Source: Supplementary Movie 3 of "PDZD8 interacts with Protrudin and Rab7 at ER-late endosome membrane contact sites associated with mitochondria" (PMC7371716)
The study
The authors examine PDZD8, a transmembrane protein of the endoplasmic reticulum (ER), in cultured mammalian cells, using tagged full-length and truncated versions, and ask how the ER, endosomes and mitochondria relate to one another.

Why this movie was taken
It is one of a set comparing cells that express a general ER marker (Sec61β), full-length PDZD8, or PDZD8 lacking its C-terminal coiled-coil domain (PDZD8-delta-CC). This one is PDZD8-delta-CC. Live grazing incidence structured illumination (GI-SIM) super-resolution imaging; the methods name COS-7 cells. Green: GFP-tagged PDZD8-delta-CC. Magenta: Rab7, a late endosome marker (fluorescent tag for this movie not certain). White: OMM, mitochondrial outer membrane, probably a Snap tag with a far-red dye. Single panel; the first frame shows green only, the last shows all three colours. Printed clock runs 0 to 39 s, 1 s per frame (frames 1 to 40); some file frames are repeats. Scale bar 2 µm.

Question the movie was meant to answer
In cells expressing this truncated protein, how do the Rab7-labelled endosomes behave over time, and how are they placed relative to the green network and the mitochondria?

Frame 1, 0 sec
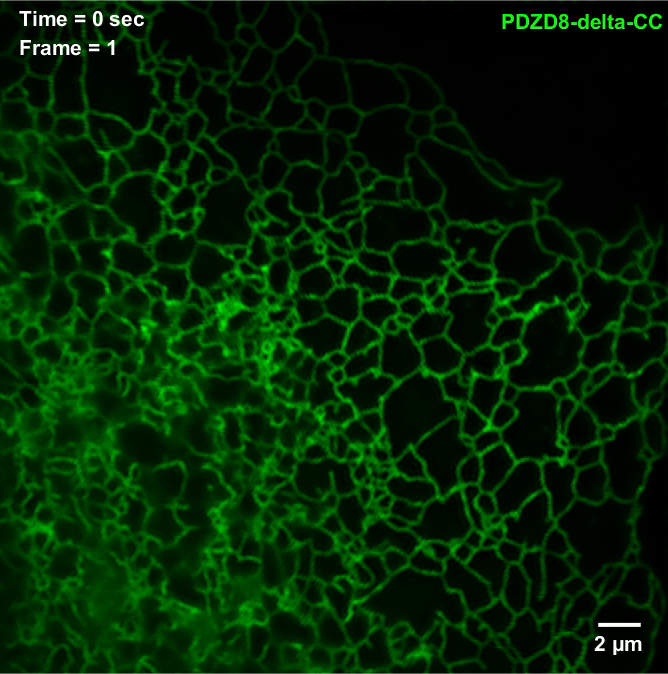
The PDZD8-delta-CC protein is spread through the endoplasmic reticulum of a flat COS-7 cell, marking out one continuous membrane system. In the thin periphery, the ER forms narrow tubules joined mostly at three-way junctions, enclosing open polygons of cytosol. Toward the thicker interior, the mesh tightens and blurs, probably because tubules are packed more closely and overlap in depth, perhaps with some sheets.

From other work, ER tubules are drawn out along microtubules by motors and fused at junctions by atlastins. Late endosomes and mitochondria move through this mesh and touch it at contact sites, where tether proteins hold membranes close enough for lipid transfer. PDZD8 is anchored in the ER and carries a lipid-transfer SMP domain; its C-terminal coiled coil has been reported to bind active Rab7 on late endosomes. Removing it tests whether the protein can still gather at endosomes, and whether endosomes stay near ER and mitochondria.

At the start, the truncated protein follows tubules fairly evenly, much as a general ER marker would, with no conspicuous rings or patches suggesting capture at endosomes. The brighter interior clusters coincide with dense ER. Rab7 and OMM are not yet displayed, so the dark gaps cannot be assigned to organelles, and contacts cannot be judged.

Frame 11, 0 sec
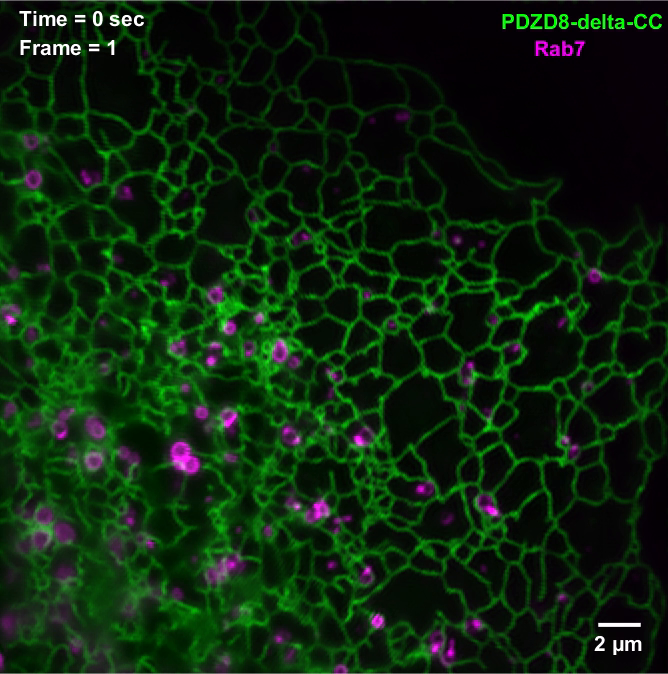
No time has passed; Rab7 is now displayed over the same ER, revealing the late endosomes in this mesh. Larger endosomes, up to roughly 1 µm across, appear as hollow rings because Rab7 sits on the cytosolic face of their limiting membrane. Brighter arcs on some rings could be Rab7-rich domains or smaller vesicles pressed alongside. Endosomes are more numerous and clustered in the interior, as is typical when dynein gathers them toward the cell centre, while the periphery holds scattered, mostly smaller ones.

Many endosomes lie beside tubules or junctions, but several sit within open polygons. The truncated protein remains a network rather than matching the Rab7 rings: the bright interior pair has tubules reaching it without a comparably bright ER coat. This fits loss of Rab7-dependent capture. Pale overlap on some rims may be ER wrapping or overlap in depth, so proximity here does not prove tethering. Most large gaps remain without Rab7, and mitochondria are still undisplayed.

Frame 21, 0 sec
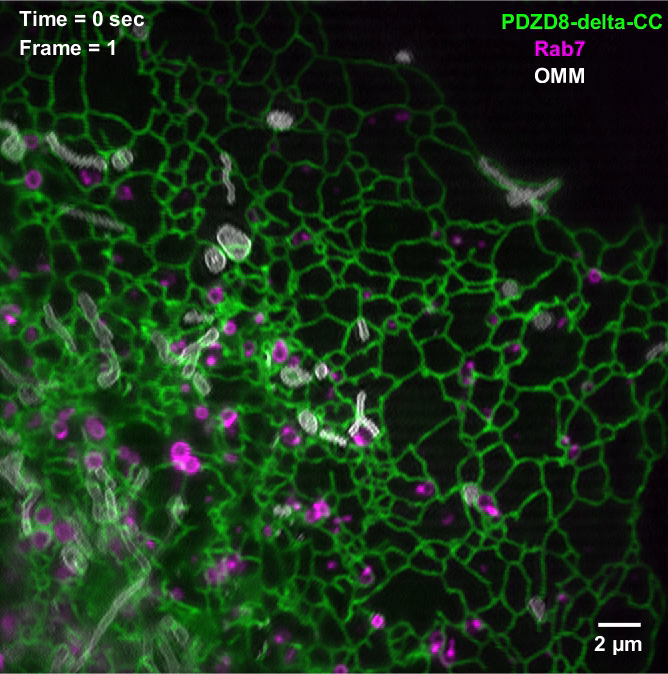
No time has passed, but the OMM signal now adds the third partner: mitochondria threaded through the same ER mesh. Their outer membranes appear as paired lines or closed outlines around a darker interior. Longer tubules lie mainly toward the cell interior, while short rods and rounded bodies are scattered outward. The rounding could reflect fission, stress or normal variation; one frame cannot separate these. Serrated edges on some may come from movement during SIM acquisition, so they should not be read as constrictions.

ER tubules run beside many mitochondria, and one crosses a large rounded one. A few sites bring all three organelles together: a Y-shaped mitochondrion holds a Rab7 endosome in its fork amid dense ER, and an outer endosome pair abuts a rounded mitochondrion. Yet many endosomes, including the bright interior pair, have no mitochondrion beside them. Three-way proximity therefore occurs without the coiled coil but is not general. Whether these pairings are held or chance encounters needs time. Mitochondria fill only some of the gaps; most remain unlabelled.

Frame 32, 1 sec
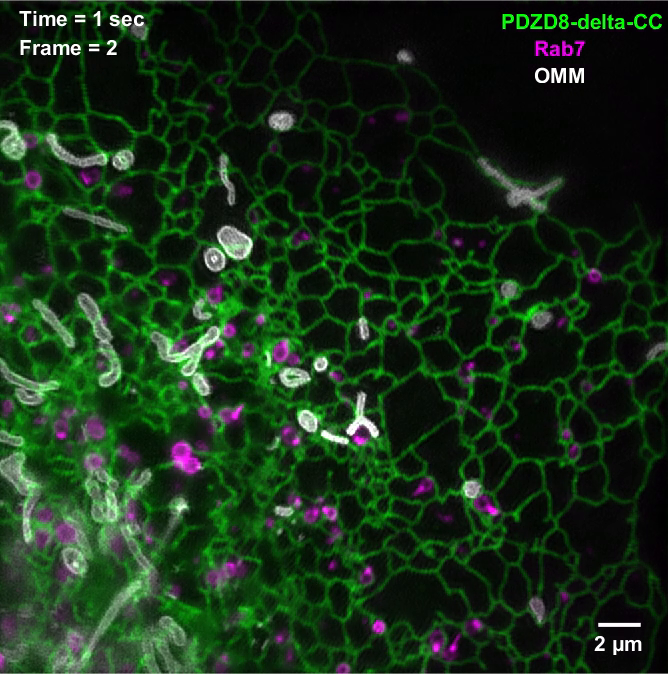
Over one second, a few late endosomes move or change shape while the ER and most mitochondria hold their places. Above the bright interior pair, a Rab7 ring becomes drawn out, with a bright pointed end. Motor pulling on the membrane, perhaps extruding a tubule, would do this, but rapid movement during acquisition could also smear it. In a small group closer to the periphery, neighbouring endosomes separate by a few tenths of a micrometre, a step compatible with motor-driven transport.

The bright pair, the endosome in the Y-shaped mitochondrion's fork and the outer endosomes beside a rounded mitochondrion stay together. Such stability shows only that these pairings outlast one second; tethering, crowding or slow diffusion could each explain it. The truncated protein still follows largely unchanged ER polygons, without gathering at the reshaped endosome.

Mitochondrial outlines are smoother and sharper, supporting the view that the earlier serrations were imaging effects rather than constrictions.

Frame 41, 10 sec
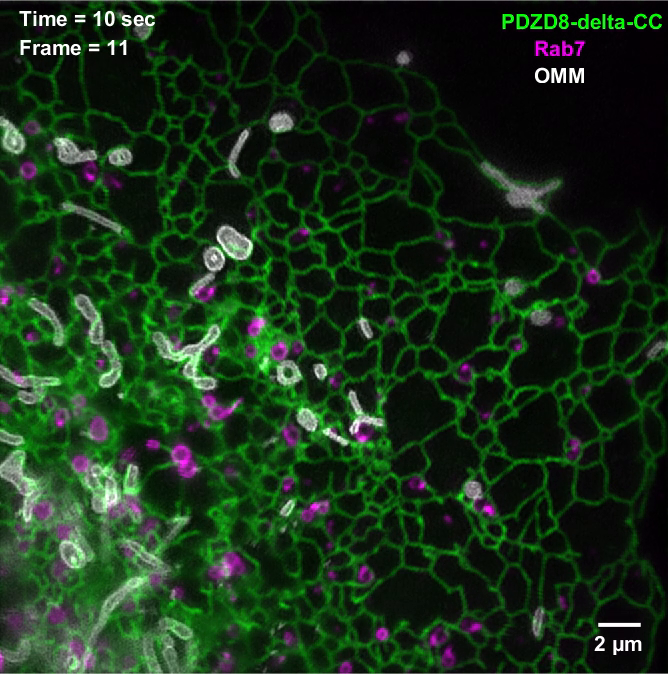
Late endosomes now divide between those carried along and those held with a partner. Beside the branched interior mitochondrion, a Rab7 endosome lingers for several seconds, then travels about 1 µm, mostly between 6 and 8 s, until it abuts a smaller one. That pause and run suggests motor transport; docking or fusion cannot be distinguished. The ER where it stops was already dense, and the truncated protein builds no new coat there.

The drawn-out endosome keeps its thin process throughout, making a real membrane tubule likelier than the smear considered earlier. A small Rab7 body that had lain against the bright pair leaves it at 3–4 s and waits roughly 0.7 µm from its rim, with an ER tubule spanning the gap. Undocking or budding from the pair would both fit.

The Y-shaped mitochondrion tilts and reshapes with its endosome still in the fork. Another endosome stays beside a mitochondrion that straightens from a hook into a rod by 2 s, whose tip reaches a rounded mitochondrion by about 10 s. Shared movement favours attachment, although confinement could do the same. Thus some mitochondrial pairings persist without the coiled coil, while peripheral ER polygons remodel only locally.

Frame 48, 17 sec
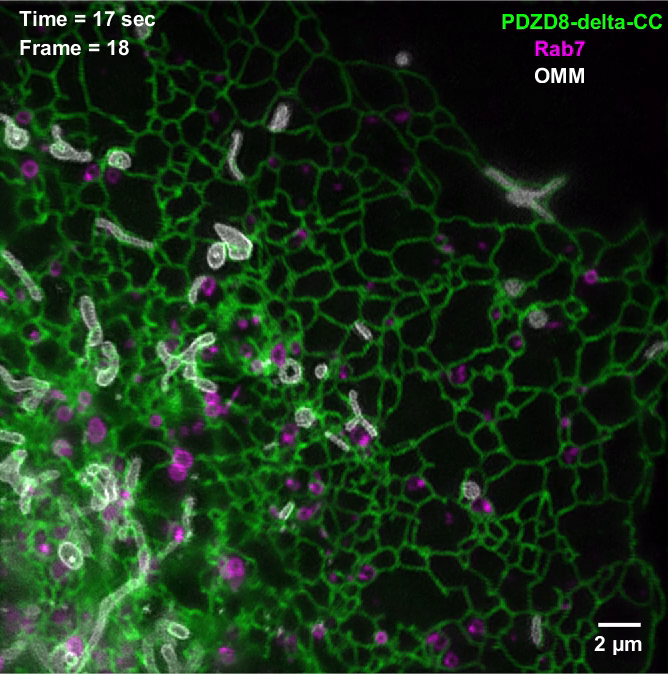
Late endosomes part from some neighbours while staying with others, so lasting attachment and brief encounter coexist in this ER. The small Rab7 body moves back toward the bright interior pair by 13–15 s, to about half a micrometre from its rim along the ER tubule between them, then darts off, smeared at 16 s and gone by 17 s, probably in a motor-driven run. The pair itself swivels but remains together.

The endosome that ran at 6–8 s moves again. It sheds its small Rab7 neighbours at 11 s, sits against another ring endosome until about 15 s, then shifts 0.8 µm to the edge of the bright ER patch by 17 s without fusing visibly. The two small bodies left behind drift to 0.7 µm apart. The drawn-out endosome's process thins, and from 14–15 s an ER tubule crosses it at one point, perhaps marking a future break.

Mitochondria are mobile too: one interior tubule straightens and glides over 2 µm. The Y-fork endosome and the one beside the former hook keep their mitochondria, while another Rab7 body stays at a bending mitochondrion from about 12 s. The truncated protein forms no new coat at any of these endosomes.

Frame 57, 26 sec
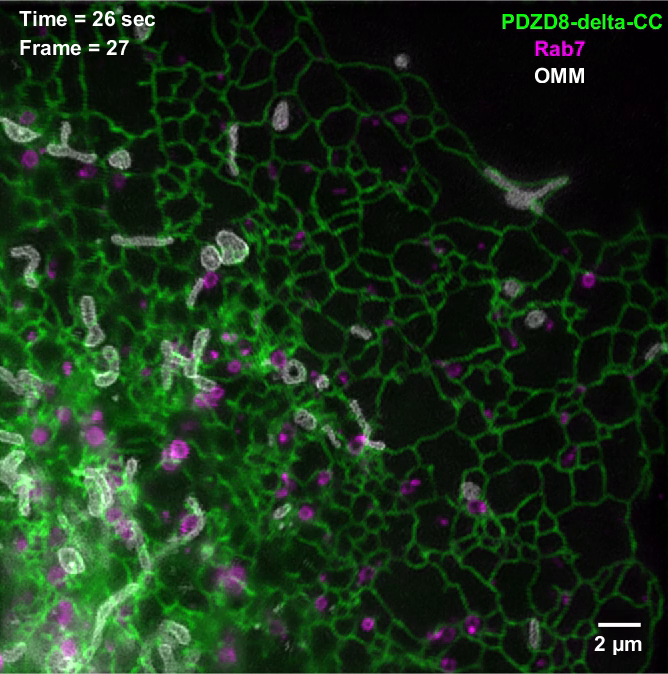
The drawn-out late endosome appears to lose its tubule by fission where an ER tubule crosses it. The Rab7 process is still continuous at 21 s; at 22 s it has cleared from the crossing, and a Rab7 fragment lies nearly 1 µm farther out along an ER tubule, moving away by 24 s. In human fibroblasts, over 80% of endosomal tubules break where they cross ER (PMC5412567). Retraction plus a passing vesicle, or overlap in depth, remains possible. If this is fission, it does not require the coiled coil on the overexpressed protein.

Other partnerships bend without breaking. The lower interior mitochondrial branch extends its tip to the bright endosome pair at 22–23 s, then curls back into a hook around its own endosome by 26 s. The pair tumbles without separating; by 26 s one member is dimmer, probably partly out of the imaging plane.

The Y-shaped mitochondrion loses one visible arm at 22–24 s, becoming a bent rod with its endosome still at the bend; the arm may have retracted or tilted out of view. The endosome beside the former hook moves to that rod's end. ER tubules keep touching the tumbling pair and by 26 s also lie at its cleft, without the bright coat that capture would produce.

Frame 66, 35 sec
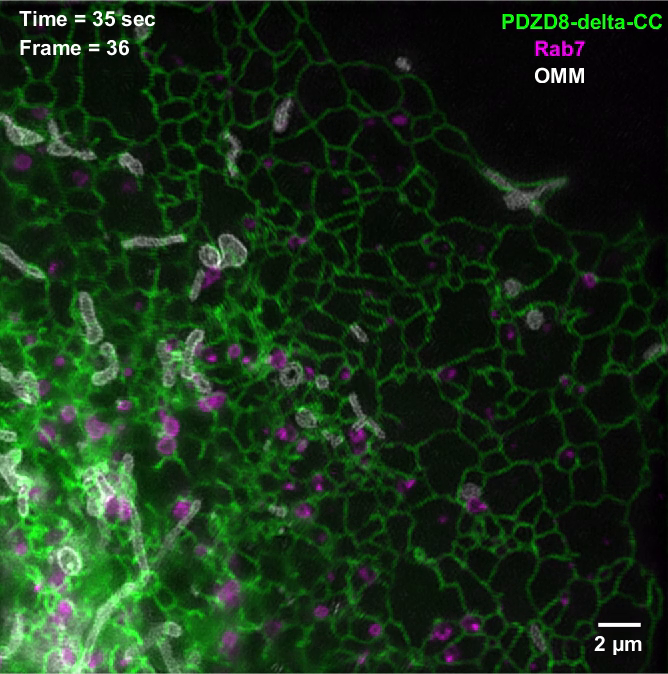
ER now closes around the bright endosome pair: from about 30 s tubules loop around the lower member, and by 34–35 s around the upper one too, meeting in the cleft between them. These loops are about as bright as nearby tubules, so the ER may cage or contact the endosomes without the truncated protein visibly concentrating there. The pair had also moved toward denser ER, so chance enclosure is possible. Its dimmed member recovers by 30 s, supporting the out-of-plane reading. A small Rab7 body reaches the upper endosome at 33 s and stays alongside; docking seems likelier than budding.

Mitochondrial partners mostly persist. The lower interior branch stays hooked around its Rab7 endosome until about 30 s, then straightens from 32 s, yet the endosome remains beside its tip. Enclosure in the hook therefore was not all that held it, although ER or crowding could.

The formerly Y-shaped mitochondrion straightens and stands about 0.4 µm from its endosome at 30–33 s, then shows a short arm touching it again at 34–35 s. That contact is thus intermittent. The rod's endosome now touches a rounded mitochondrion as well, and the outer endosome keeps its own.

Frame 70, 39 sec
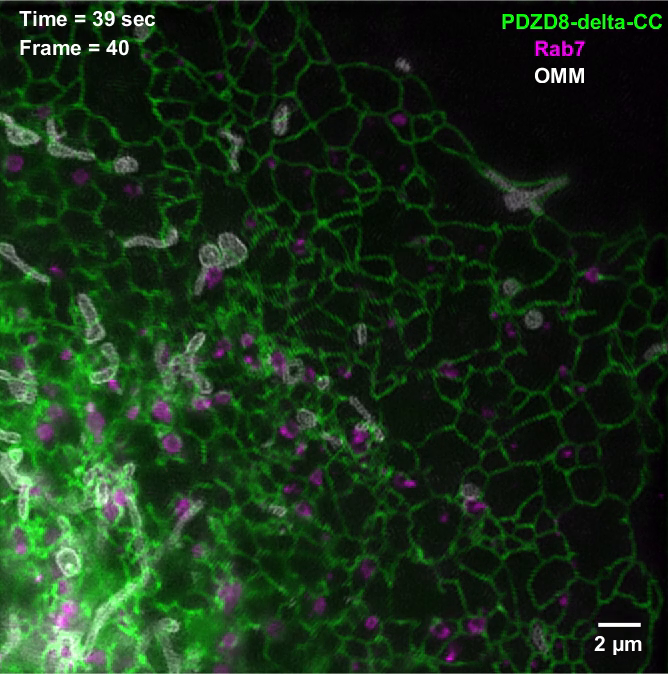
The long-lasting bright endosome pair now parts, showing that an association held for over half a minute is reversible. The two Rab7 bodies still touch at 36 s, separate by 37 s and end about 1.7 µm apart centre to centre, up from roughly 1 µm. Nearly all the movement is by the upper endosome, so a pull on one partner, or loss of a shared tether followed by its transport, fits best. The ER that already lay in their cleft remains in the opening gap, while each endosome stays within a loop of tubules. ER could help part them or simply follow. No mitochondrion lies at the pair as it parts, unlike the mitochondrial contacts that drive lysosome untethering in HeLa cells (PMC9437119). The smaller body beside the upper endosome is no longer distinct, through fusion, overlap or loss of focus.

The endosome at the lower mitochondrial branch tip and the outer one beside a rounded mitochondrion keep their partners to the end. The Y-shaped mitochondrion shows both arms again from 36 s, once more around its endosome. The truncated protein still builds no bright endosomal coat. Endosomes can therefore stay near ER and mitochondria without its visible accumulation, but this movie alone cannot show whether the coiled coil normally strengthens those contacts.

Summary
In this COS-7 cell, the ER forms a continuous mesh through which late endosomes and mitochondria move, meet and sometimes stay together. At 0 s the truncated PDZD8 follows tubules and junctions much as a general ER marker would, while Rab7 outlines endosomes and OMM outlines mitochondria. Peripheral ER polygons remodel locally over the movie, but the network persists.

Endosomes behave in mixed ways. One lingers beside a mitochondrion, runs about 1 µm at 6–8 s, then rests against another endosome and moves on. A small Rab7 body leaves the bright pair at 3–4 s, comes back near it and darts away at 16–17 s. Another endosome carries a thin process that an ER tubule crosses from 14–15 s; at 21–22 s the outer part detaches and moves off. Other endosomes keep mitochondrial partners as these bend: a hooked branch straightens from 32 s without losing its endosome, and a Y-shaped mitochondrion loses an arm, stands slightly off its endosome at 30–33 s, then forks around it again by 36 s. The bright pair tumbles for over 30 s, becomes enclosed by ER loops, then separates by 37 s. The truncated protein builds no bright coat around any followed endosome.

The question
The movie answers the question partly. It shows clearly that Rab7 endosomes remain mobile, pause, change shape and separate, and that many lie near ER tubules while only some adjoin mitochondria. The truncated protein follows the ER rather than the Rab7 rings: at 0 s it is no brighter on Rab7 bodies than in neighbouring ER. In the companion movies, Sec61β behaves similarly, whereas full-length PDZD8 rings nearly every Rab7 endosome, many times brighter than its surroundings. This supports a need for the coiled coil in visible capture at endosomes, consistent with its binding to active Rab7 (PMC8458453).

Proximity does not prove tethering, especially in the crowded interior. Endogenous PDZD8 or other tethers may hold these contacts. With one cell per condition and different cell regions, the movies cannot show whether truncation changes contact frequency, duration or endosome motion.

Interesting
1. Endosomes stay beside mitochondria that bend and straighten, notably at 26–39 s, and one fork regains contact after a gap of about 0.4 µm. A flexible tether is plausible, with moderate confidence; crowding or an ER cage could do the same. Compare pair lifetimes with randomized tracks, then deplete candidate tethers, including endogenous PDZD8, and check contacts by electron microscopy.

2. A rod-shaped mitochondrion touches a rounded one with its tip at 10–12 s, backs away by about 20 s, then returns with its endosome, which touches the rounded mitochondrion from about 30 s. The endosome might mark a site of mitochondrial interaction, or all may simply converge. Confidence in the return is high, in any function low. Matrix photoactivation would test for fusion, and Drp1 imaging for later fission.

3. An endosome's process breaks at 21–22 s where ER crosses it, and the bright pair separates by 37 s with ER already in its cleft. Endosomal tubules in other cells usually break at ER crossings (PMC5412567), so ER-associated fission is plausible for the process, with moderate confidence; a role for ER in parting the pair is a low-confidence guess. Faster volumetric imaging with microtubule and retromer markers, plus spastin or TMCC1 depletion and acute motor inhibition, could separate these explanations.

